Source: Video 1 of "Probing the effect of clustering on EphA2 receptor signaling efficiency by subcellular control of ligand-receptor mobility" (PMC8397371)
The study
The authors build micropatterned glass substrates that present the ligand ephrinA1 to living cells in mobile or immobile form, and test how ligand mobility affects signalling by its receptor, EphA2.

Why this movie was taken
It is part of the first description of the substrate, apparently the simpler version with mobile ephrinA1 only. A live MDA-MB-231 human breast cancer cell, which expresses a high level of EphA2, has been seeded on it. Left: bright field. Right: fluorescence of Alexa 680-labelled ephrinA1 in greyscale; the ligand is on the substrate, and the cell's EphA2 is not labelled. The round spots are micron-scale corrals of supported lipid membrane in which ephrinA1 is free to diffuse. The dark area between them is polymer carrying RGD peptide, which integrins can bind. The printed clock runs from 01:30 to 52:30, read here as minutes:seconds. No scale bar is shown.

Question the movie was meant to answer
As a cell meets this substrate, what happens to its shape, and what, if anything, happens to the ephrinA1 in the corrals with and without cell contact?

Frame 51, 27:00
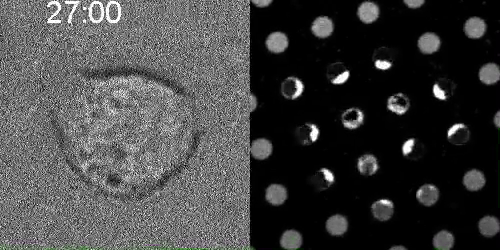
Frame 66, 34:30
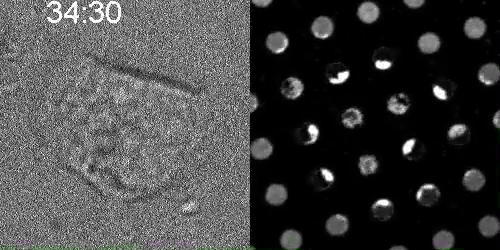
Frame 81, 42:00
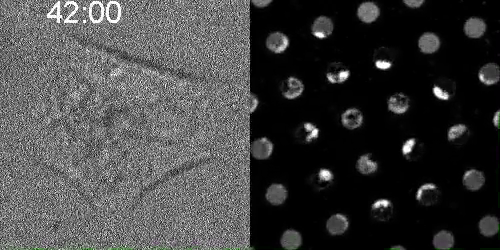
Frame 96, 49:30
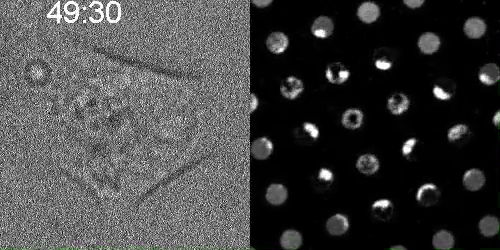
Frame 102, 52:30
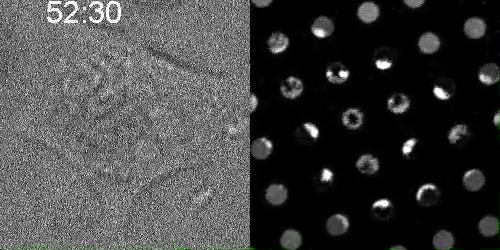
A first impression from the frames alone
EphA2 keeps capturing ephrinA1 in corrals that lie outside the visible concave edges. Seen: from about 33:00 these corrals gain or keep cell-facing arcs while the rest of each corral dims, and they stay depleted to 52:30. Placing the bright-field outline over the ligand image puts them roughly one corral diameter, and in one case perhaps more, beyond the dark concave edge, which does not advance. Inference: either a very thin lamella or retraction fibres extend past the edge, making it an internal actin arc and not the true cell border, or the cell has left receptor-bearing membrane on the ligand as it drew in. Continued draining favours living contact. The distance is an eye estimate.

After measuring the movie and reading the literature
Cell grips ligand patches past its visible edge
In one spreading breast cancer cell, two of 19 gripped ligand patches (one clear, one faint) lie just past the dark line that looks like the cell's border, perhaps because thin, barely visible membrane still reaches them or was left on them when the edge drew back.

Two tests this claim needs could not be run: the panels have no fiducial to prove their registration, and Video 1 has no membrane, EphA2 or actin label. What follows is position and timing in one cell; the cause is inferred.

By the end 19 of 26 measured corrals hold polarised ephrinA1. Two lie past a traceable dark edge. Corral A, across the lower-right concave margin, is clear: it polarised from 27 min, and its far part fell to about 20% of start by 42 min while far corrals stayed uniform. The edge reached A's rim at 31.5-34.5 min, then drew back, leaving the crescent 11-15 px outside, about 0.6 of a corral diameter. The first reader missed that approach and retreat. Corral D is weaker, with a faint edge 25 px from its centre. The corral below the left edge, C, faces the cell's tail and touches the authors' outline, so it is a poor example.

Against misregistration, crescents lie outside the line on the opposite, top margin too at 30-33 min; from 39 min that top gap disappears, so the later evidence is weaker. Three bright-field images (25:30, 37:30, 49:30) repeat earlier ones while fluorescence moves on; they do not create A's gap.

Labelled movies show one plausible parallel each. In Video 4 a ligand spot forms ahead of the F-actin body and actin arrives later, as Fig 5C shows. In Video 2, corral P keeps Grb2 10-13.5 px from the bright body after a lobe withdraws, but at lower thresholds it is inside dim Grb2 signal. That supports thin living membrane, not a detached patch. Corral Q keeps its ligand cluster at least 23 min after Grb2 drops about five-fold. It is one of 17 clusters, and six never had Grb2, so unlabelled neighbours may explain it.

Ligand remixes within seconds (FRAP), so something holds these crescents. Thin or residual membrane is the likeliest holder, but live link and remnant are not separated; A had stopped draining by 42 min.

The paper draws A outside its outline in Fig 1C, counts it as underneath the cell in supplement 1D, and does not discuss it. Retraction fibres are well known (not opened). The lesson is modest: in this cell the bright-field outline missed at least one engaged corral. A membrane label with tagged EphA2 would decide.

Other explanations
1. Left-behind membrane with no living link, as cause for A (a sub-case of the above): about 15-20%. For: edge touched A, then retreated; Video 2 corral Q keeps its ligand cluster (about 213 to 173) for at least 23 min after its labelled protrusion leaves and Grb2 falls from about 55 to 10. Against: Q is 1 of 17 clusters, and 6 of 17 never had Grb2 (maximum <=9), so unlabelled neighbours that hold ligand are common in that movie and could hold Q; P argues for live thin membrane.

2. Panel misregistration: about 10%, untestable directly. Against: at 30-33 min the crescent on the opposite, top side (59/133) is also 9-11 px outside the dark line, so one shift cannot remove both; the published overlay also leaves A outside. For: from 39 to 48 min the top gap vanishes or reverses, so opposite margins do not exclude a shift at those later times.

3. Optical offset of the dark line alone (thick body seen, lamella not): about 12%. The line moved relative to A's fixed crescent, but a focus change could contribute.

4. Repeated bright-field images: real, <3% as cause; the gap is present in the other frames.

5. A second, off-field cell: about 4%; A's and D's crescents point to this cell.

6. Bleaching or display scaling: <2%; far corrals stay symmetric.

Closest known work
Nearest paper opened: the source, PMC8397371. Same cell and corrals: Fig 1C draws A's crescent outside the outline, and Fig 5C shows clustering ahead of F-actin. What is left as new: the edge-distance timing at A (touch, then retreat, crescent kept), the conflict between Fig 1C and supplement 1D, and Video 2 corrals P and Q.

PMC5836524 (partly opened; my terms hit only its reference list): abstract says EphB2 repulsion requires trans-endocytosis of receptor-ligand complex. Uptake on withdrawal, not retention on a substrate.

PMC3718327 (partly opened): stress fibre and transverse arc review; background only.

PMC5674152 and PMC9786993 (search results only): retraction fibres and migrasomes left by migrating cells; integrin-ECM pairing in the first. Same general behaviour, no ephrin.

Ten searches found no paper on ephrin clusters held outside a visible concave margin; classic papers outside the open collection were not checked.

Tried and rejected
Registering panels by finding the corral pattern in mean bright field: uninformative. Automatic edge tracing at C, top72, top239: contrast too weak. Focus jumps as cause of the rounder cell at 25:30 and 37:30: these are repeated images. C and B as outside cases: they border the tail. P as a cluster fully off the cell: rejected, distance 0 at lower Grb2 thresholds. N in Video 2: no Grb2, probably another cell. Micrometre distances: not given, since scale bars in Fig 1C and supplement 1D imply different pixel sizes.

